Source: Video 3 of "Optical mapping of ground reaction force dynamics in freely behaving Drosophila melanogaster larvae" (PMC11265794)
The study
The authors adapt optical interference methods to measure the vertical forces that small, soft-bodied Drosophila larvae exert on a deformable surface, and combine this with tracking of body movements.

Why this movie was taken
It shows fast (WARP) mapping of a freely behaving wild-type (Canton S) larva, about 1 mm long (second instar by the methods), during forward crawling. The wet larva is on a collagen-coated soft elastomer between two thin gold mirrors; local thickness is calculated from images at two alternating wavelengths. There is no fluorescent marker. Left panels: displacement ("indentation") map in nm, flat (top) and as a 3D projection (bottom). Right panels: the same data after high-pass Fourier filtering ("FFT"), which makes denticulated cuticle easier to see. In the left panels, blue is surface pushed down and red is surface raised; colour baselines differ between the filtered panels. 3D axes are in µm, to beyond 500. Maps were acquired at an effective 60 per second; no clock is printed and playback speed is not stated. Some small marks may be dust.

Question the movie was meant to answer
How does the larva's contact with the substrate change over space and time as it crawls?

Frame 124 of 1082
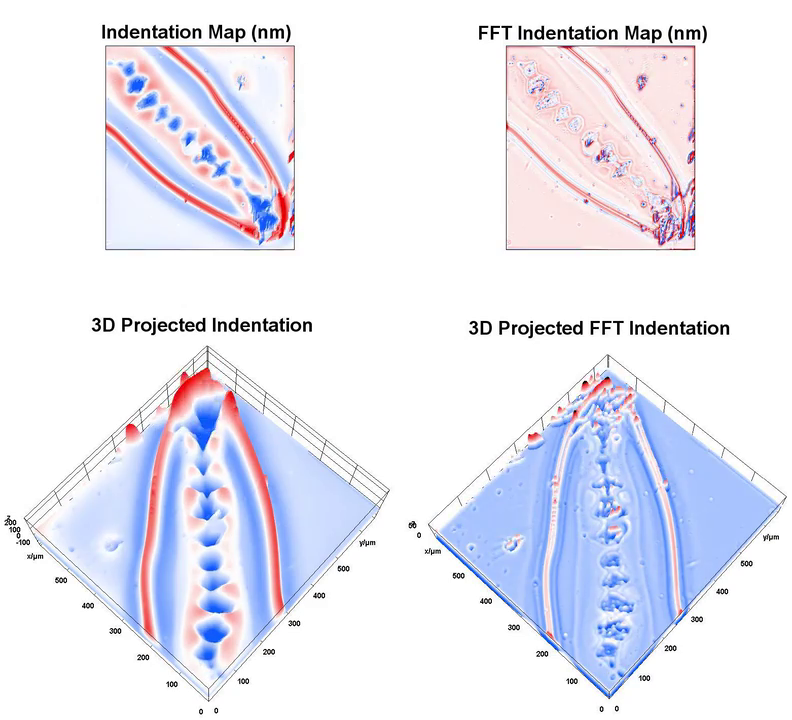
The Drosophila larva crawls as a soft hydrostat: segmental body-wall muscles squeeze a fluid-filled cavity, and the ventral cuticle bears rows of tiny denticles that grip the ground. In forward crawling, known from other work, motor circuits in the ventral nerve cord drive a contraction wave from tail to head. Each segment in turn lifts, moves forward and plants again while its neighbours anchor the body. The experiment asks where and when each contact presses and releases, reading force through nanometre deformation of the elastomer. The opening card labels this pass real time, so the speed of each event is the animal's own.

Here the larva rests on a chain of discrete footholds rather than one continuous belly contact. About ten depressions run along its midline, roughly 65 µm apart, and filtering reveals fine speckle inside them, consistent with denticulated cuticle. Between and beside them the substrate is level or raised. The contacts differ in size, with smaller ones mid-chain, so load is not shared evenly; whether a wave is passing cannot be judged from one frame. The two raised ridges flanking the body are probably the edges of its water film, where surface tension pulls the elastomer up. They converge on one body end, where the larva makes a large, irregular contact. Whether this is head or tail awaits movement.

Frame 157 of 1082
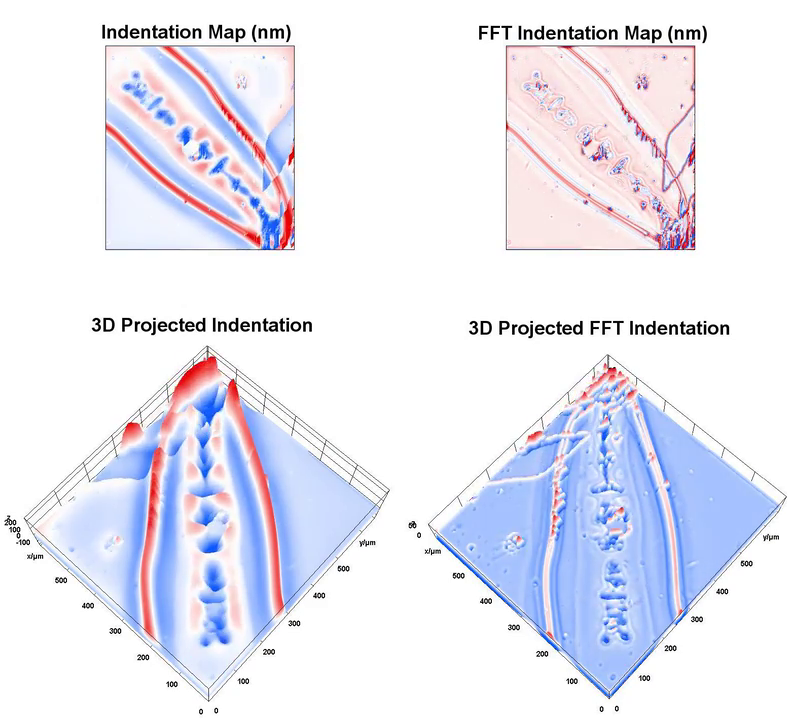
The larva starts a new stride by drawing in the end farther from the converging ridges while the middle of the body holds on. The far footholds mostly stay put at first, although the tip briefly loses and regains a small extension behind the last foothold. Late in the interval that tip and the deep depression ahead of it move inward by about 80 µm and break into small, shallower lobes. Segmental muscles shortening and lifting that end would explain both changes. If so, it is the tail and the wave will travel toward the converging end, though the direction still needs to be seen.

Mid-body footholds largely keep their places, consistent with anchoring. One has broadened, perhaps taking on load, but the blank patch inside it may be a failure of the displacement calculation, as may the sharp-edged area beside the body. The converging end repeatedly spreads and narrows its contact, which would suit a probing head with mouthparts, but this is not decisive.

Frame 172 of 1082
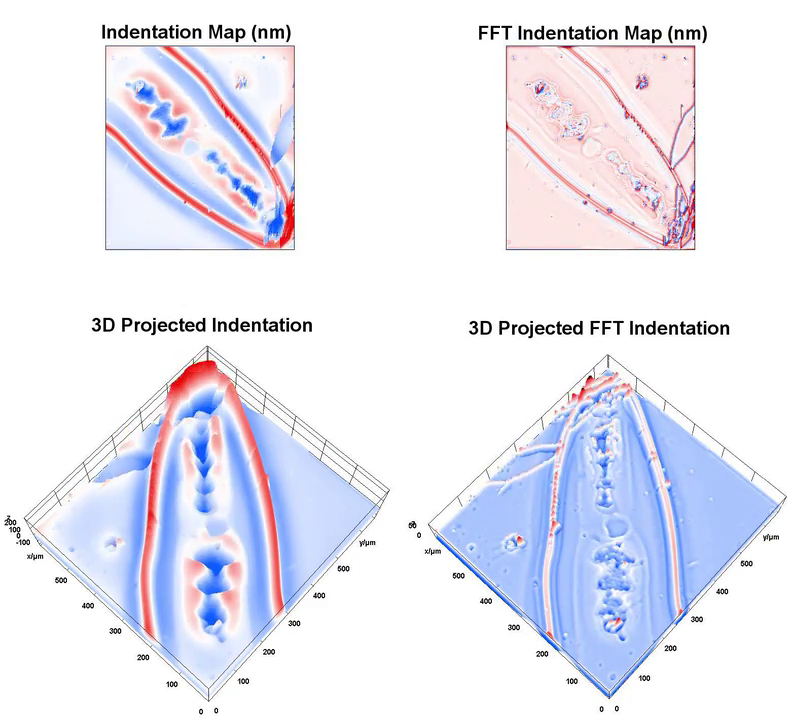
The larva now shows the travelling wave, and it runs toward the converging end. A gap opens just ahead of the terminal contact, then moves forward as each foothold in front lets go and new ones form behind. By the end it has reached mid-body, where the broadened foothold used to press. This supports the earlier reading: the far end is the tail, and the stride is forward.

Behind the gap, the tail segments have replanted as a deep, three-lobed contact. They are probably bearing load again and bracing the body as the segment ahead is pulled up and forward by its muscles, though the map cannot show muscle activity. The faint round dimple left in the gap may be residual water or barely touching cuticle. Ahead of the gap the anterior footholds remain planted, and the one nearest the head has enlarged, perhaps taking up load shed by the lifted segment. The blank patch vanished with its foothold, so it says nothing about contact there.

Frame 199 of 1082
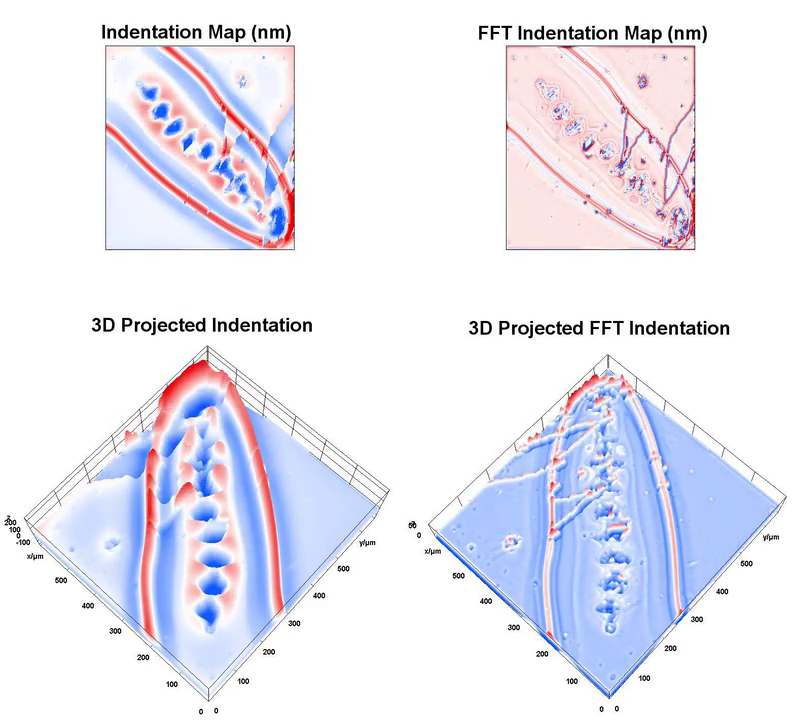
The larva completes the stride: the lifted zone runs from mid-body to just behind the head and closes, restoring a nearly continuous chain of footholds. Ahead of the gap, mid-body footholds shrink and release in turn. The enlarged one near the head does not simply let go: its press moves headward by roughly 100 µm, shrinking until it joins the head's contact, while new footholds form behind. Segmental muscles contracting in turn, with planted segments as the brace, fit the sequence, and the moving press suggests that the last anterior segments are squeezed toward the head before they unload.

The rear footholds barely shift once planted, but their merged three-lobed contact resolves into separate, more evenly spaced presses with raised substrate between them. Those segments are probably relaxing and lengthening, so load returns to individual denticle bands.

The head end stays in contact as the wave arrives, its press first deep, then broader, and finally a compact oval. Mouth hooks could be anchoring it, but the map cannot identify them, and its advance is hard to judge at the field edge. The sharp lines now crossing onto the body are probably calculation errors, so anterior contact details are less reliable.

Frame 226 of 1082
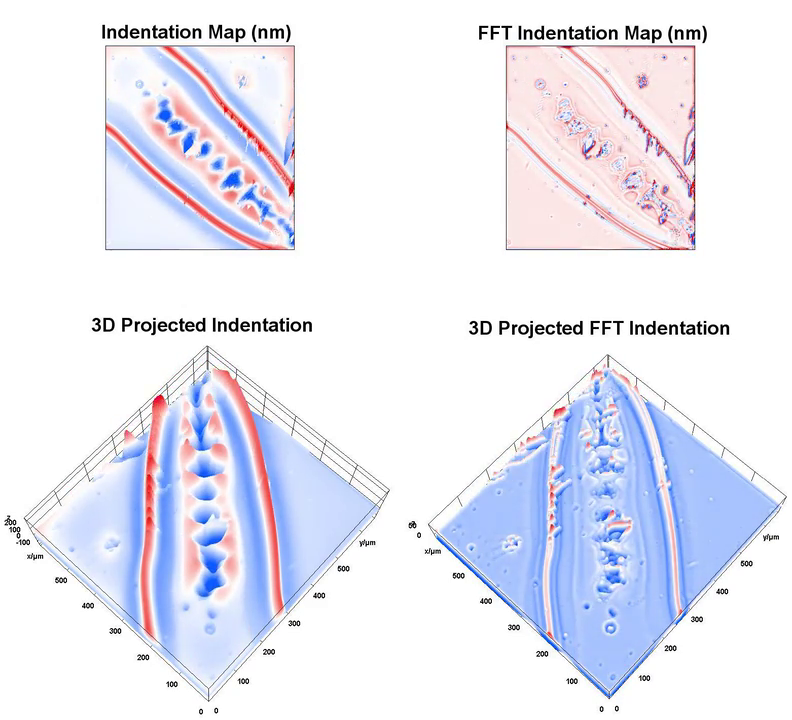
The larva finishes one stride by pushing its head forward and already begins the next by drawing in its tail. Early in the interval the head's compact oval press stretches toward the field edge and is lost, and the water-film ridge that closed around it now opens beyond the view. The head's advance, unclear before, is therefore supported. Contact there then strengthens and weakens, possibly as the head probes or re-anchors.

The rearmost foothold moves about 50 µm headward and fades against its neighbour. Faint paired dots then appear behind it, one on each side of the midline, probably terminal cuticle touching down separately. The presses just ahead deepen and crowd together, as expected if posterior segments are shortening. The small ring left behind stays put, so it is probably residue rather than loaded cuticle. Mid-body footholds barely shift, consistent with bracing both ends.

In other work on larvae, crawling has a piston phase, with head and tail moving together, and a wave phase (PMC9199175). The overlap here fits that, but the gut is not visible. No lifted gap has yet travelled into mid-body.

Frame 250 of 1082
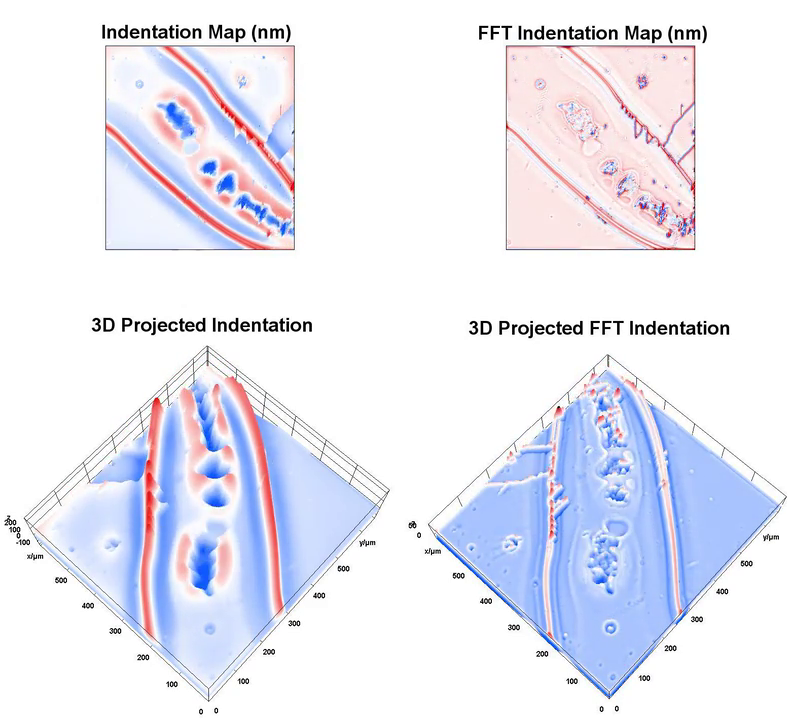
The larva launches its second wave, and this time the tail clearly re-anchors before the body ahead lets go. The faint rear dots swing headward by roughly 90 µm while they deepen and fuse into a lobed contact, so they were lightly loaded terminal cuticle on its way to a new plant. A similar lobed contact appeared in the first stride, which suggests a regular tail structure or posture. It probably braces the body while the next segments shorten and swing.

Replanting is gradual, but release is abrupt: the crowded presses ahead of the tail vanish, leaving it as an isolated deep press with a raised rim. The contact then extends forward as the next segment lands, while the gap's front edge advances into mid-body.

A smooth, speckle-free dimple remains where a foothold released. It has the same shape and lies at the same place on the substrate as the dimple of the first stride, so it is probably a fixed feature there, such as a trapped pocket of water or a local irregularity, rather than touching cuticle. Anterior footholds largely hold their places, consistent with anchoring, while contact near the head becomes a tighter chain, perhaps taking up shed load.

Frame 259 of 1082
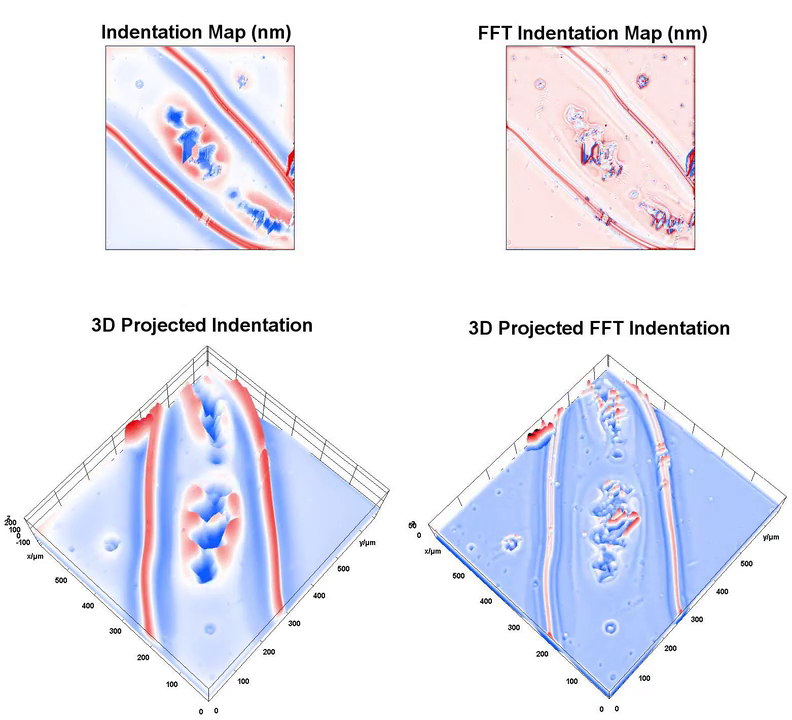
The larva's second wave moves through mid-body, carrying the lifted zone toward the head at nearly constant width, about 100 µm. One mid-body foothold lets go and the next starts to shrink, in tail-to-head order, while planted cuticle advances behind them at about the same rate. Keeping the lifted zone short leaves footholds at both ends to brace the moving segments. The tail press now stands about 120 µm ahead of its place after the first wave, nearly two foothold spacings, so each segment probably steps about that far.

Release here takes several frames, softening the earlier "abrupt" reading: each press shrinks to a small, smooth round dimple before fading. The dimple slides headward as it shrinks, so it is probably the last lightly touching cuticle being pulled forward rather than water left behind.

The rearmost press stays planted and separates from the contacts ahead, as if the tail segments were starting to lengthen again. Sharp-edged breaks in the fresh contact are probably calculation errors, so its depth is uncertain. The anterior chain still holds, though its rear edge is lightening.

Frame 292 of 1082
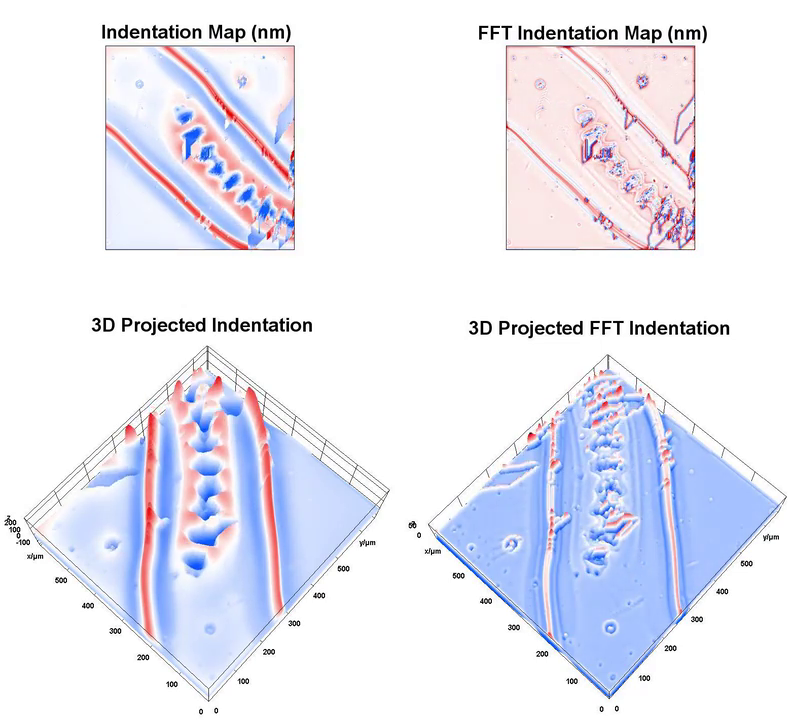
The larva brings its second wave into the anterior body, and the lifted zone passes out of view as a full row of footholds forms behind it. The anterior chain lets go from its rear edge toward the head, shrinking to a small remnant and then to no clear press. The planted chain meanwhile advances at a fairly steady pace, with fresh denticle speckle where segments land. For a while no anterior foothold is visible, so bracing at both ends, as I described earlier, cannot be confirmed here; the head may be anchored beyond the field or lifted.

Behind the front, the merged contact again resolves into separate, regularly spaced presses with raised substrate between and beside them. This repeat of the first stride fits segments relaxing and lengthening until each bears on its own protopodium, the denticle-bearing ventral foot. The tail press holds at first, consistent with a rear anchor, then creeps about 25 µm headward and lightens as the row is completed. Jagged breaks make the newest anterior contacts and their depths unreliable.

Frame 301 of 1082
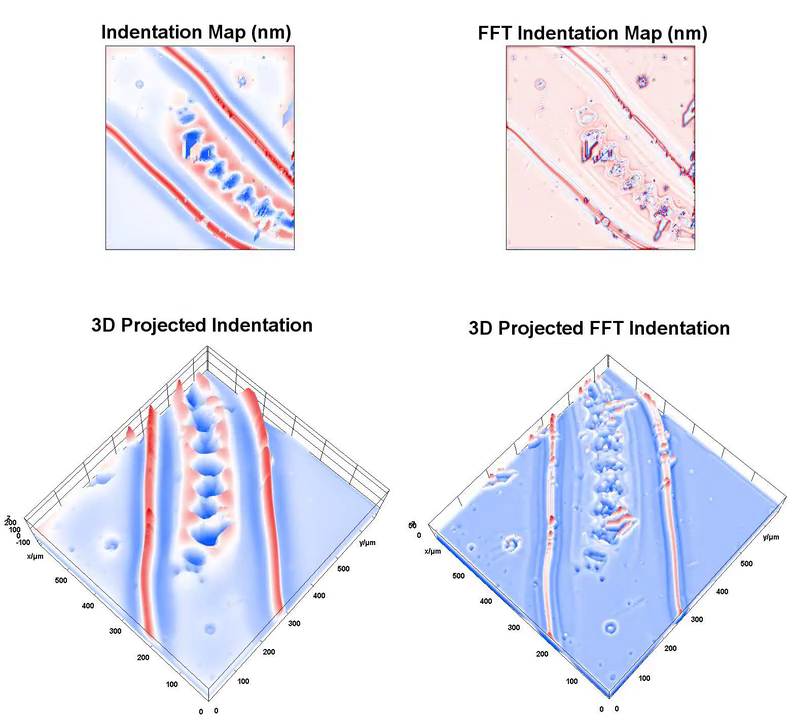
The larva is probably starting a third stride, unloading its tail while the segments ahead remain planted. The rearmost foothold weakens progressively from a deep press to a shallow outline with faint dots around it, so the rear anchor of the last wave is giving way. The same fading opened the second stride, which supports a repeating cycle. Posterior muscles probably lift and draw in the tail, though clear forward displacement is not yet visible.

The next foothold forward stays deep and may now be the rear brace; the sharp break inside it makes its exact load uncertain. Mid-body presses keep their places and denticle speckle, and no lifted gap has entered the chain.

Toward the head, the jagged contact resolves into more distinct presses. Newly landed segments are probably settling onto separate footholds, but part of this clarity comes from fewer calculation errors. The head lies outside the view, so whether it has replanted before the tail releases cannot be judged.

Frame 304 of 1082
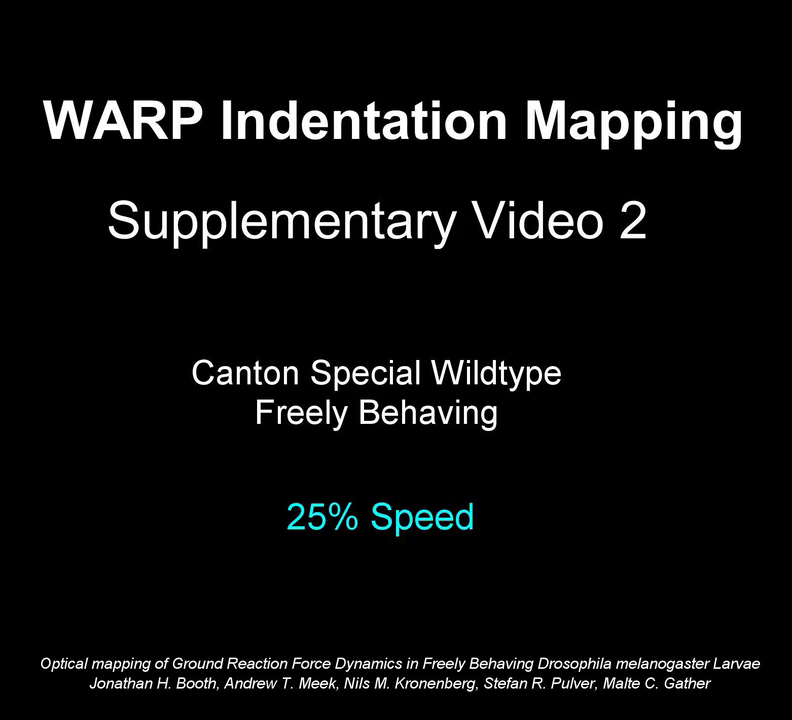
The larva's third stride stays unresolved: the record cuts to a title card just after the tail foothold had weakened, with the mid-body footholds still planted. Tail unloading is therefore seen opening another cycle, but no third wave is shown passing through the body, and whether the head re-anchors before the tail lets go remains open.

The card announces a wild-type, freely behaving larva at 25% speed, probably a slowed replay of the same crawl. If so, the strides that follow are the same events, not independent evidence that the cycle repeats. Slower playback could still help with the order of events: whether each foothold shrinks before it lets go, and how soon a segment replants behind the lifted zone. Any slower-looking wave after this point must first be corrected for playback speed before it is read as slower muscle contraction.

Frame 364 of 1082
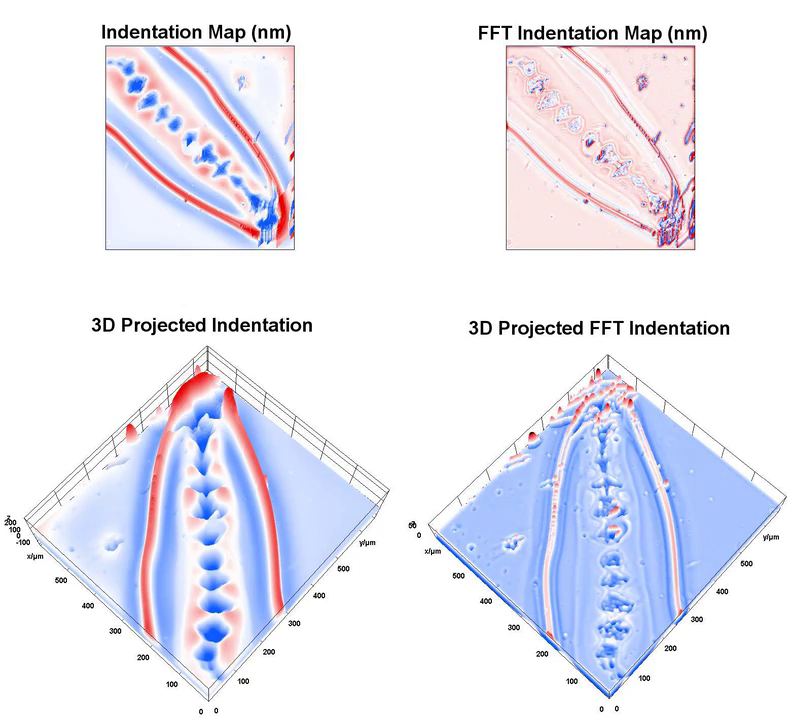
The larva is back in a planted posture, with about ten separate footholds from tail to head and no lifted gap, so no wave is visibly crossing the body. The chain, and the water-film ridges closing around the head, closely resemble the opening posture. This supports the idea of a slowed replay, so this is probably the same pre-stride moment, not recovery from the unfinished third stride.

Denticle speckle fills the larger rear footholds, while several mid-body and anterior ones are narrower, so the segments press unequally even when none is clearly swinging. Raised substrate beside and between the presses is probably elastomer displaced by the loaded cuticle, perhaps helped by the water film pulling upward, so it need not mark muscles lifting the body. The head still makes a broad, irregular contact, but jagged calculation errors there prevent a reliable reading of its depth or of any mouth-hook grip.

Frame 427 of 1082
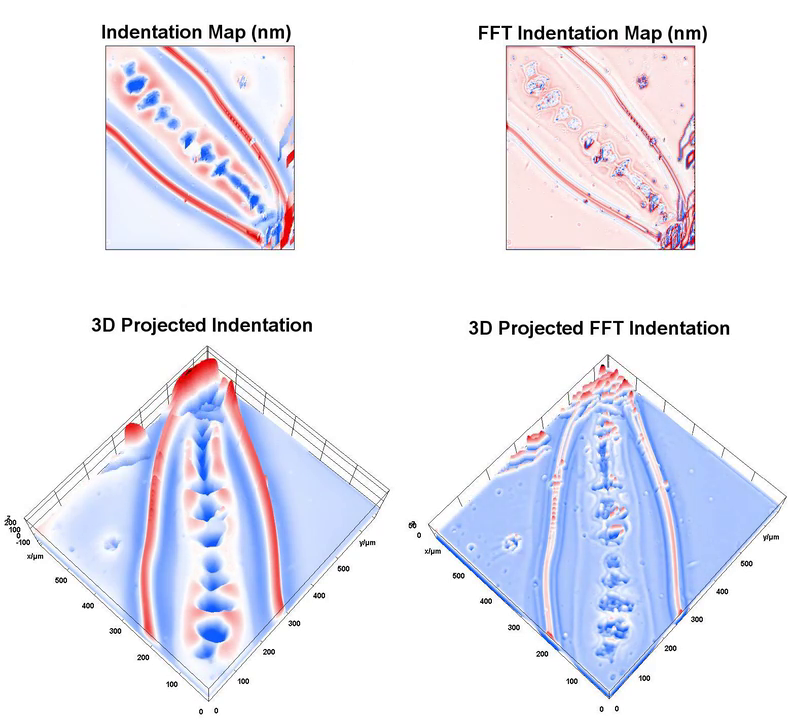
The larva is preparing its stride at both ends while mid-body stays planted, with no lifted gap yet in the chain. The tail tip lets go first: the small extension of contact behind the rearmost footholds disappears, leaving a compact terminal press, and the foothold just ahead broadens and deepens. Posterior muscles are probably lifting and drawing in the tip, shifting load onto the next segment. At this slower pace the loss of tip contact is a separate, early step, well before the rear footholds move.

The head end changes more. Its contact spreads into a broad press, narrows, then weakens near the field edge, while the segments just behind bear down as a deeper, nearly continuous strip. This fits a head that probes or reaches forward while the anterior segments take its load, though calculation errors obscure the terminal contact. The raised substrate around the head also shifts, probably because the water film follows the moving tip.

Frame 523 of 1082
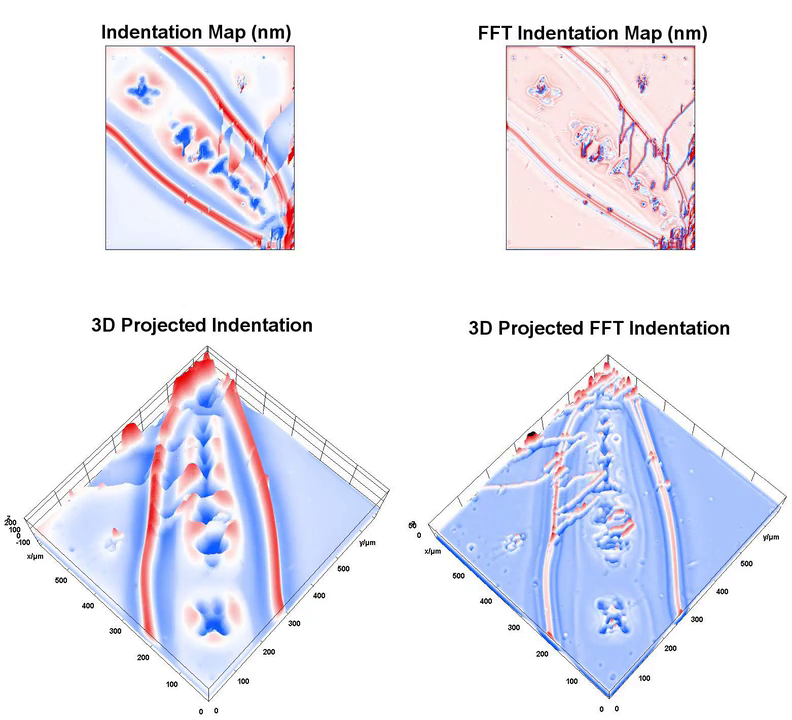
The larva draws its tail forward about 100 µm and sets it down before the lifted zone opens widely, so the first wave starts from a newly placed rear anchor. The tail tip first touches down again behind the deep rear foothold, so the unloading in my last note was not the final lift. The whole rear contact then moves inward, lightens and breaks into small lobes. The foothold nearest the tail empties while these lobes are still shallow; the next ones let go as the lobes strengthen, leaving the tail as an isolated, four-armed press with a raised rim. Touchdown therefore comes before release, but firm loading overlaps with it. The lobes I earlier read as release belong partly to replanting; the lobed shape is probably terminal cuticle gripping at several points.

The body ahead of the gap stays planted, and the press at its rear edge deepens and broadens, probably taking load from the lifted segments. The water-film edge ahead of the head shifts roughly 25 µm forward as the tail moves in, which fits the piston phase of larval crawling (PMC9199175), but calculation errors make head contact uncertain.

